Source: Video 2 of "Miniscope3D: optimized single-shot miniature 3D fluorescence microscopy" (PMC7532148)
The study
The authors build a miniature fluorescence microscope in which a mask of microlenses with different focal lengths replaces the tube lens. Each camera exposure is one 2D measurement, from which a 3D volume is computed.

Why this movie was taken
It is a test on a live, moving sample, a freely swimming tardigrade (species not stated) stained with SYBR-green. No genotype or treatment comparison is described. At the start, the left panel (grey) is the raw camera data, in which light from the sample passes through many microlenses, so it is not an ordinary focused image. The right panel is the computed 3D reconstruction in a wireframe box, with fluorescence in false colour (apparently dark purple dim, yellow-white bright; no colour scale is given). At the end, two boxes show the reconstruction, apparently from two viewing angles. Recording was at up to 40 frames per second; no clock or scale bar is visible in the frames supplied, and playback speed is not stated. Videos 2 to 6 share the same description; the number comes from the file caption.

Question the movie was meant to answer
What can be seen of the shape, position and movement of a freely moving stained animal when each volume is computed from a single 2D exposure?

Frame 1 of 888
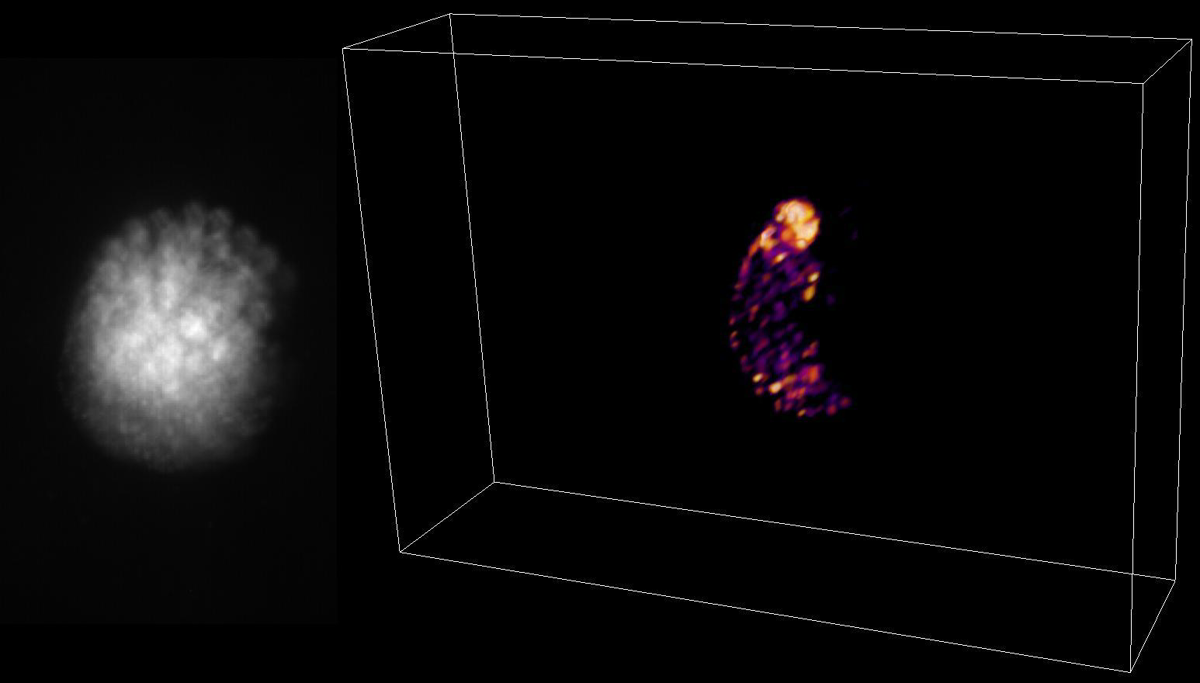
The animal is a tardigrade, a roughly thousand-celled, eight-legged animal whose flexible cuticle encloses a fluid-filled body cavity. From other work, tardigrades have no circular body-wall muscle: thin muscle strands attached to the cuticle shorten against pressurised body fluid, so shortening one side bends the trunk, while other strands move the stubby, clawed legs. SYBR-green binds nucleic acids, so its signal should mainly mark nuclei, plus any DNA-rich material in the gut, but not muscle or cuticle directly. The experiment asks whether posture and movement can be followed in depth as the animal bends and turns freely.

At this moment the tardigrade holds its trunk in a C, with a convex flank lined by small bright spots and both ends turned toward the concave side. That posture fits stronger muscle shortening along the concave flank, though one frame cannot show whether it is bending or straightening. The scattered spots are probably nuclei or clusters of them. One end holds a much brighter, compact mass; it could be the nucleus-dense head with brain and pharynx, or stained gut or gonad contents, so I leave head and tail unassigned. The scalloped raw image is overlapping lens copies of this one animal, not a cluster of cells.

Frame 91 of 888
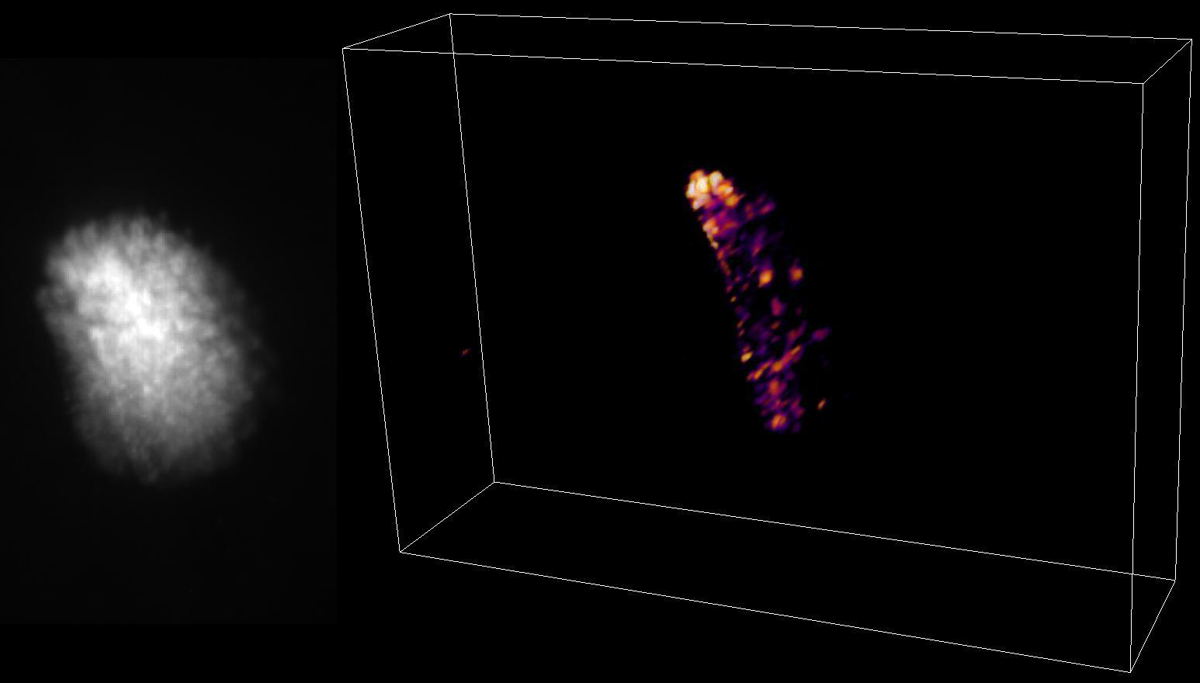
The tardigrade first snaps into a tighter curl and then uncurls, so that its C-shaped trunk becomes almost straight. By frame 9 the bright end has jerked inward and the distance between the two ends has dropped by about 15%; the dim half smears in the frame before, as a fast real movement would. That distance then grows, ending about a third above its starting value. The brightly stained end swings outward first, partly returns, then swings out again, while the dim end stays hooked for longer and straightens last. Such staggered opening suggests that separate muscle groups act along the trunk. Probably the strands on the concave flank shorten together, then relax while those on the opposite flank shorten, with body fluid and the elastic cuticle helping to restore length. A roll or tilt could hide some of the remaining bend.

Small stained projections now stand out along the formerly concave flank. They may be legs, which would make this the belly side and the earlier posture a ventral curl, but no claws are resolved. The SYBR-green-bright mass stays at the same end throughout, though this does not establish it as the head.

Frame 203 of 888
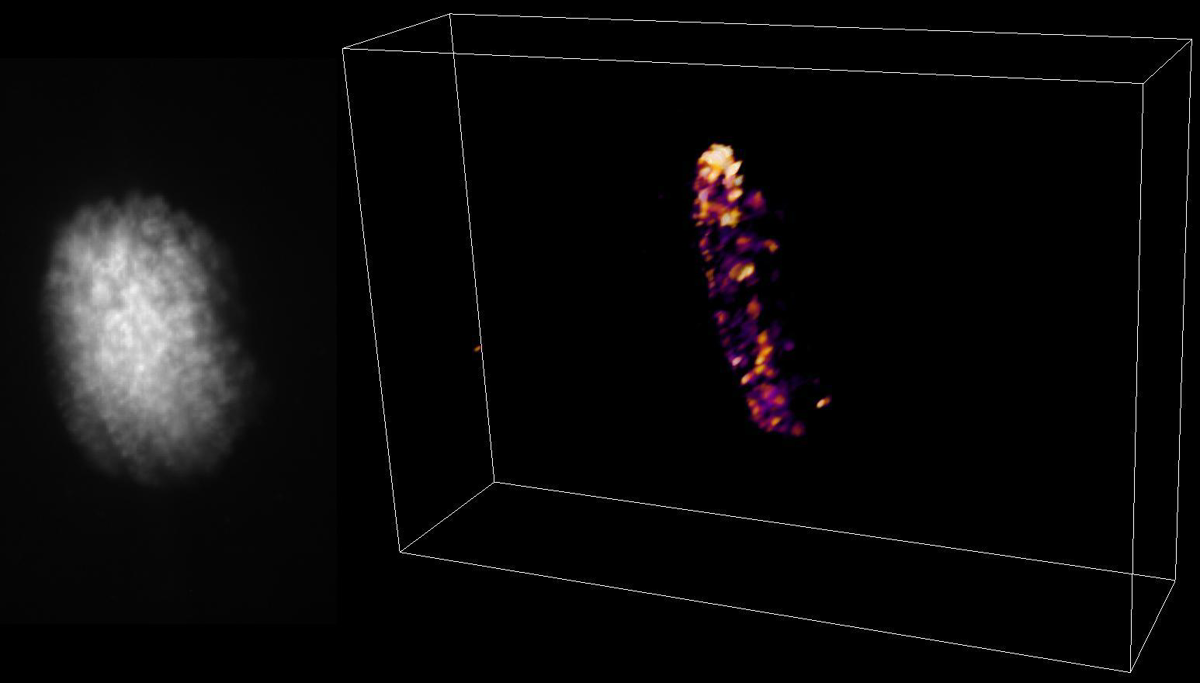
The tardigrade first stretches and then starts to curl again, gently and toward the same flank as before. Its brightly stained end keeps reaching outward until about halfway through, when the end-to-end distance is about a tenth longer than at the start and the trunk nearly straight. That end then swings back toward the former concave flank in two small steps, the dim end hooks in, and a shallow C remains with the trunk still long. Probably muscle strands along the trunk ease while body pressure extends it, and strands near the two ends then shorten.

About three stained bumps, roughly evenly spaced, show along the concave flank midway through. Tardigrades have three pairs of trunk legs plus a hind pair, so this strengthens the idea of a ventral side, though clusters of nuclei could look similar. One earlier candidate probably is not a leg: the isolated spot beside the dim end stays put while that end moves, so it is more likely a stained particle.

Behind the bright tip, stained tissue now often rings a dim centre. In stained tardigrades, nuclei surround a central brain neuropil (PMC4015553), so a brain is possible, as is a pharynx or gut lumen.

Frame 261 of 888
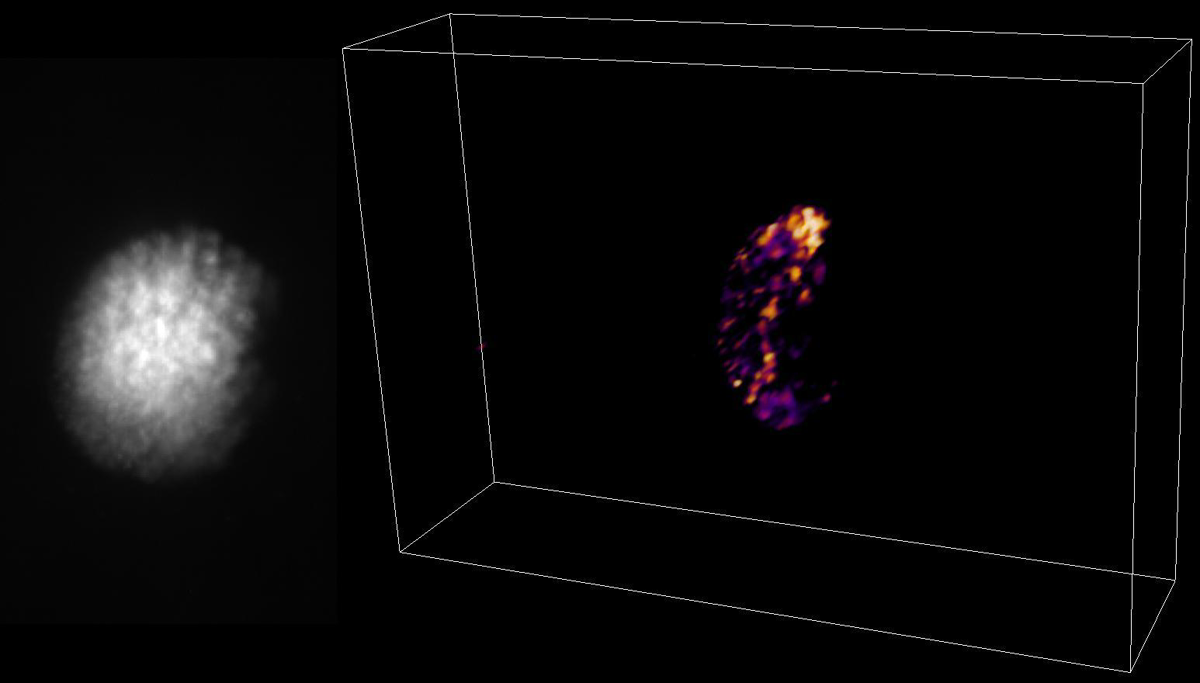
The tardigrade bends again in two phases: a slow lean, then a rapid curl. Its brightly stained end first drifts toward the concave flank, and the trunk holds a shallow C. That end then eases partway back, lengthening the body slightly, before it swings sharply inward: in about a dozen frames just before the current one the end-to-end distance falls by about a quarter. Because the dim end moves much less, most of the curl comes from the other half. Probably muscle strands along the concave flank there shorten together, and displaced body fluid helps stretch the opposite flank, where the stained spots arch outward. Foreshortening by a tilt in depth could add to the apparent shortening.

A chain of SYBR-green-bright spots now runs lengthwise, nearer the concave flank. It could be nuclei of the ventral nerve cord, which would fit a ventral curl, but gut cells or leg bases remain possible.

The dim end and the nearby stationary spot fade during the fast curl, which suggests a reconstruction or display effect rather than DNA loss.

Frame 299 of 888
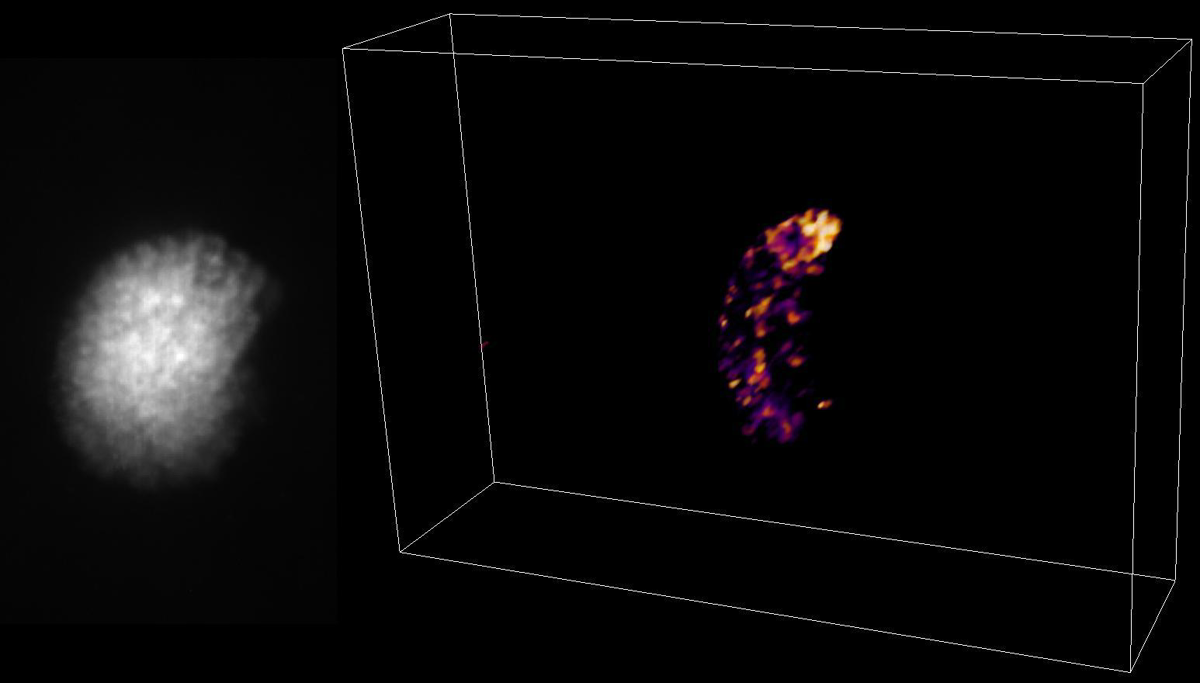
The tardigrade holds its curl while the brightly stained end nods: that end swings farther toward the concave flank, stays there briefly, then lifts partway back. The dim end meanwhile extends slightly away, leaving the trunk a little longer. Probably muscle strands near the bright end shorten and then ease, while body fluid under pressure keeps the rest extended.

A second row of about three SYBR-green-bright spots emerges along the concave flank, leaving the earlier chain nearer mid-body. A slight roll about the long axis would do this. The new row could be leg bases and the chain ganglia or gut cells. Because both rows largely keep their order, they are probably attached tissue rather than drifting storage cells.

The bright mass intermittently shows a dim centre. Brain nuclei around the mouthparts could look like this, modestly favouring a head, but gut or gonad remains possible. The particle beside the dim end brightens again without moving, supporting a reconstruction or display cause for its earlier fading.

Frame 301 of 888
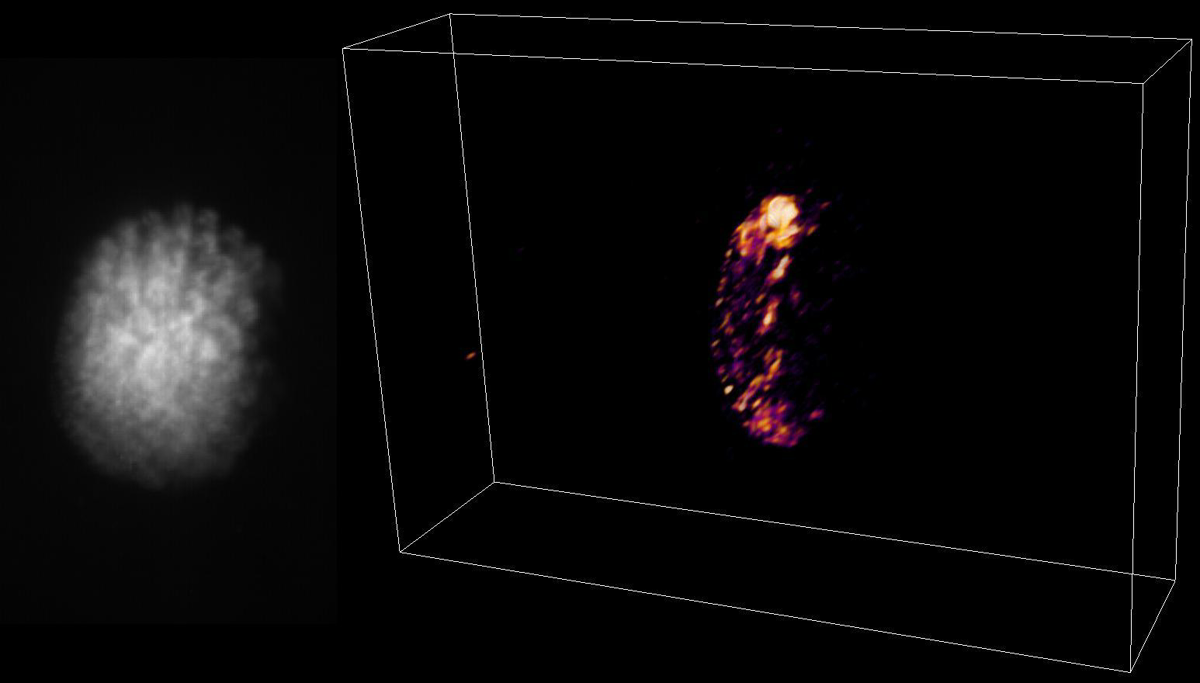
The tardigrade appears in a new, straighter posture, but this is a cut to another moment, so I would not read it as a muscle-driven movement. Everything changes within a single step: the raw camera pattern jumps, the brightly stained end lies nearly in line with the trunk, and spots along the whole body rearrange. The distant speck and the stationary spot beside the dim end, both apparently outside the animal, shift by nearly the same amount in the same direction. Muscle strands could straighten one end quickly but would not move those particles, so the field itself has shifted by a small amount. How much time the cut skips is unknown.

The familiar particles and the similar position suggest the same animal, and its bright SYBR-green mass remains at the same end, now compact and rounded without a clear dim centre. A different viewing side could hide such a centre. Roughly four elongated clusters run lengthwise along the trunk. Tardigrades have four trunk ganglia (PMC4015553), so the ventral nerve cord remains possible, as do leg bases or gut cells. The dim end looks brighter, which need not mean more stained DNA.

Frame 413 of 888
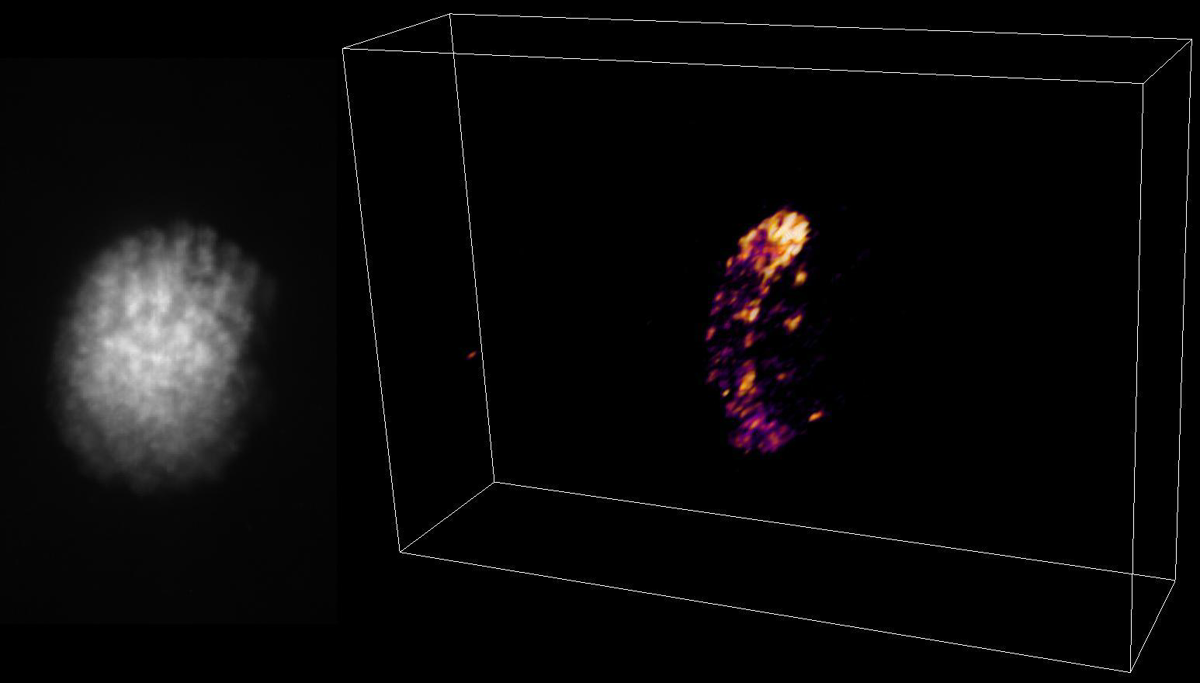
The tardigrade first stretches, then curls rapidly, and finally eases partway open. Its brightly stained end pushes outward until only a shallow C is left, drifts back, then in about a dozen frames midway swings sharply toward the concave flank, cutting the end-to-end distance by about 15%. It holds there for some 25 frames before re-extending slightly. The dim end shifts the opposite way during the curl, so some whole-body tilt probably adds to the bending. This repeats the earlier pattern of a slow lean followed by a fast curl. As before, muscle strands along the concave flank probably shorten and then relax, while pressurised fluid and the cuticle help restore length.

As it curls, the lengthwise chain of SYBR-green-bright clusters lies nearer mid-body and a second row becomes clear along the concave flank. This resembles the arrangement before the cut, suggesting a repeatable roll that exposes fixed tissue. Leg bases beside ganglia would fit, but left and right leg rows or gut cells could too.

The bright mass briefly regains a small dim centre, so its earlier absence says little against a head. The spot beside the dim end again stays put as that end moves, supporting a separate particle.

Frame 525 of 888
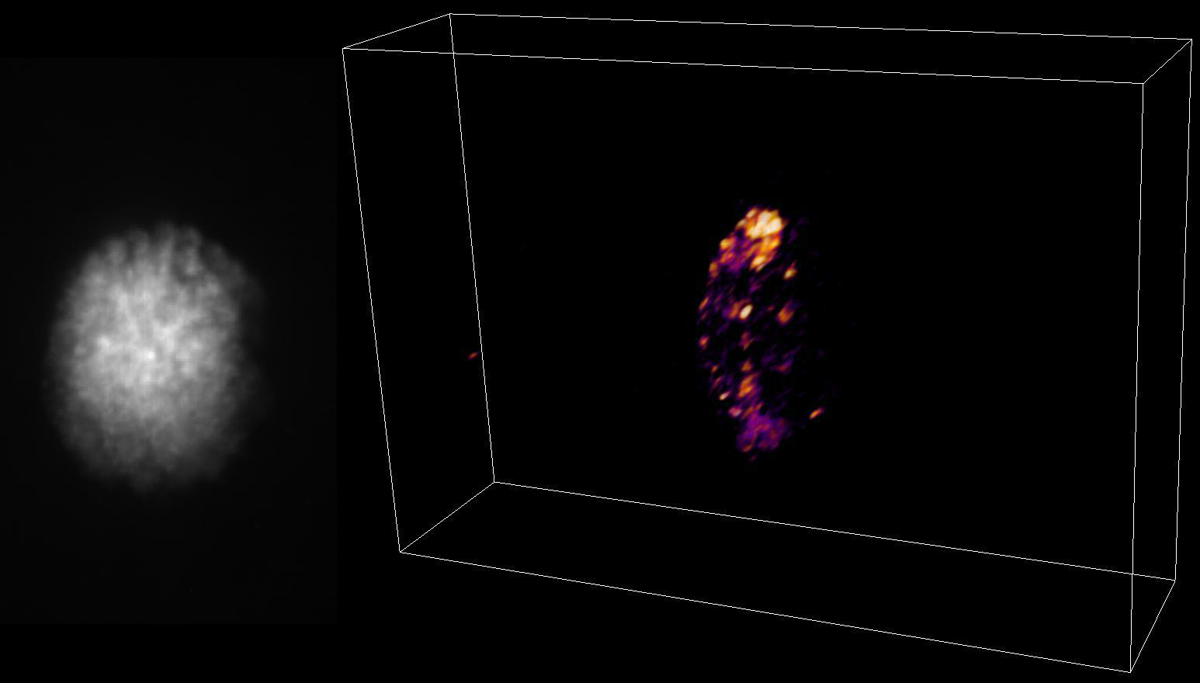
The tardigrade extends its trunk and then shortens it again, mostly from the brightly stained half. That end swings outward, dips slightly back, then pushes out farthest, making the body about 15% longer. In fewer than 20 frames just before the current one it pulls in, restoring nearly the starting length and shallow C. The slow extension and quicker return fit muscle strands easing while pressurised fluid and cuticle stretch the trunk, then shortening again. The dim end moves less and may be anchored, perhaps by the hind legs, though no grip is visible.

The SYBR-green-bright clusters along mid-body spread apart and draw together with the trunk, as tissue attached to it would. Tilt in depth could mimic part of this. The second row stays visible even at greatest extension, so I would drop my earlier link between its appearance and curling; roll seems to vary independently.

The dim end and bright mass both look dimmer by the current frame, while the distant speck does not. Their brightness therefore seems tied to the animal's posture, perhaps through tilt or overlap in the reconstruction, rather than to a loss of stained DNA.

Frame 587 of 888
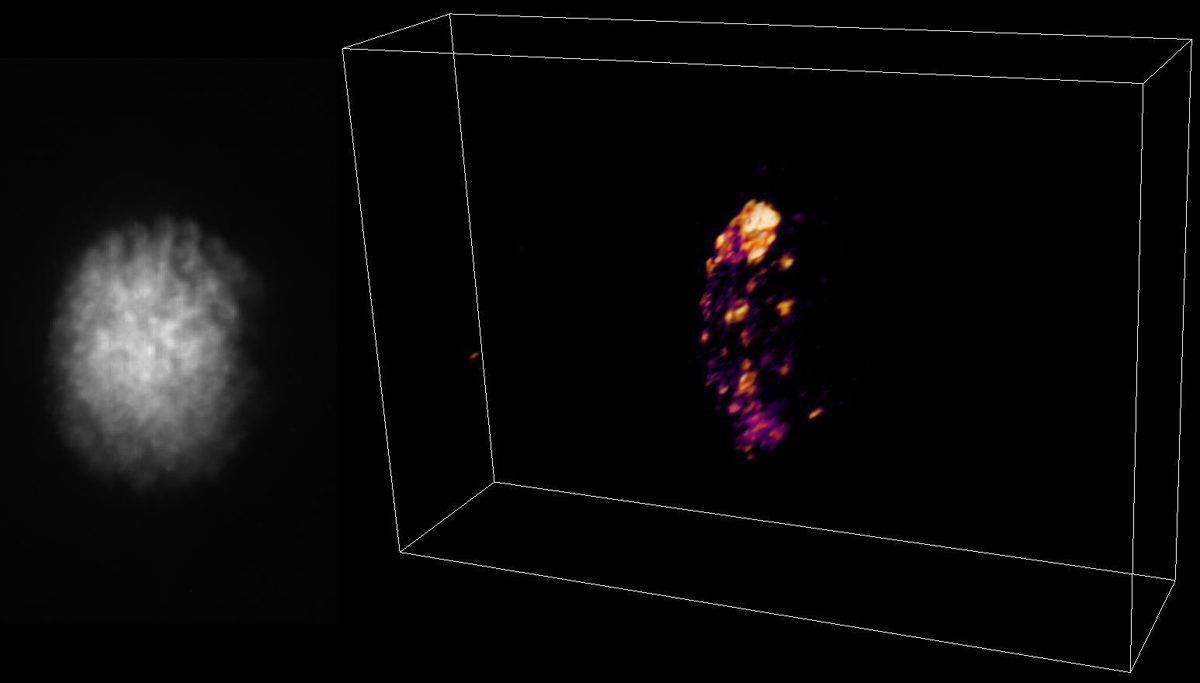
The tardigrade extends slightly, then mostly holds a shallow C. Its brightly stained end pushes out early, lengthening the trunk by about 5%, and later slips back a little. The two second-row spots nearest that end shift with it, while the third stays almost still, so the stretch is confined to the bright half. Probably muscle strands there ease against body-fluid pressure while the dim half stays put, although a small tilt could contribute.

Deeper change is less uniform. The mid-body SYBR-green cluster nearest the dim end appears to split, with one part closer to mid-body, then returns to nearly its starting arrangement. The neighbouring second-row spot barely moves, so simple trunk stretching does not explain this. A single leg swinging forward and back would fit, as would gut contents shifting inside the body or a local roll revealing different nuclei. This weakens my suggestion that the chain is ganglia.

The bright mass brightens and then dims partway again without the distant speck following, so this probably reflects small changes in posture or tilt; I would not read added DNA staining.

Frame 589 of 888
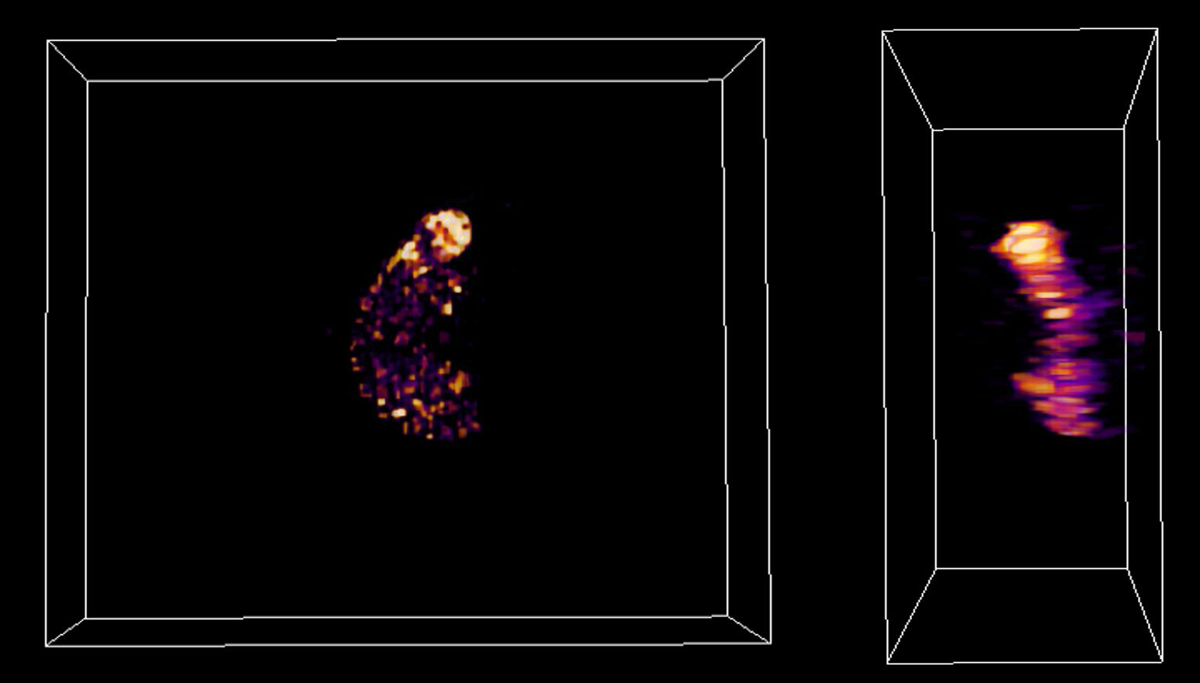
The tardigrade is back in the posture it held at the very start, now seen from two directions. The curl, the rounded bright mass and the spots along the convex flank match the first frame, so this abrupt change is probably a replay of the opening recording rather than new behaviour. The face-on view shows a body that looks broader than the earlier oblique view suggested.

The side view adds what the opening could not show: the tardigrade also bends or tilts in depth. The bright mass lies at a different depth from most of the trunk, and a smaller stained cluster near the other end is offset the same way. Muscle strands probably shorten unevenly around the trunk, combining bending with a tilt or twist. The length changes estimated from the oblique view were therefore projected lengths. The streaks along depth reflect coarser depth resolution, not elongated nuclei.

The rounded mass shows a dim centre. Nuclei around a pharynx or brain neuropil would fit, but gut or gonad contents remain possible.

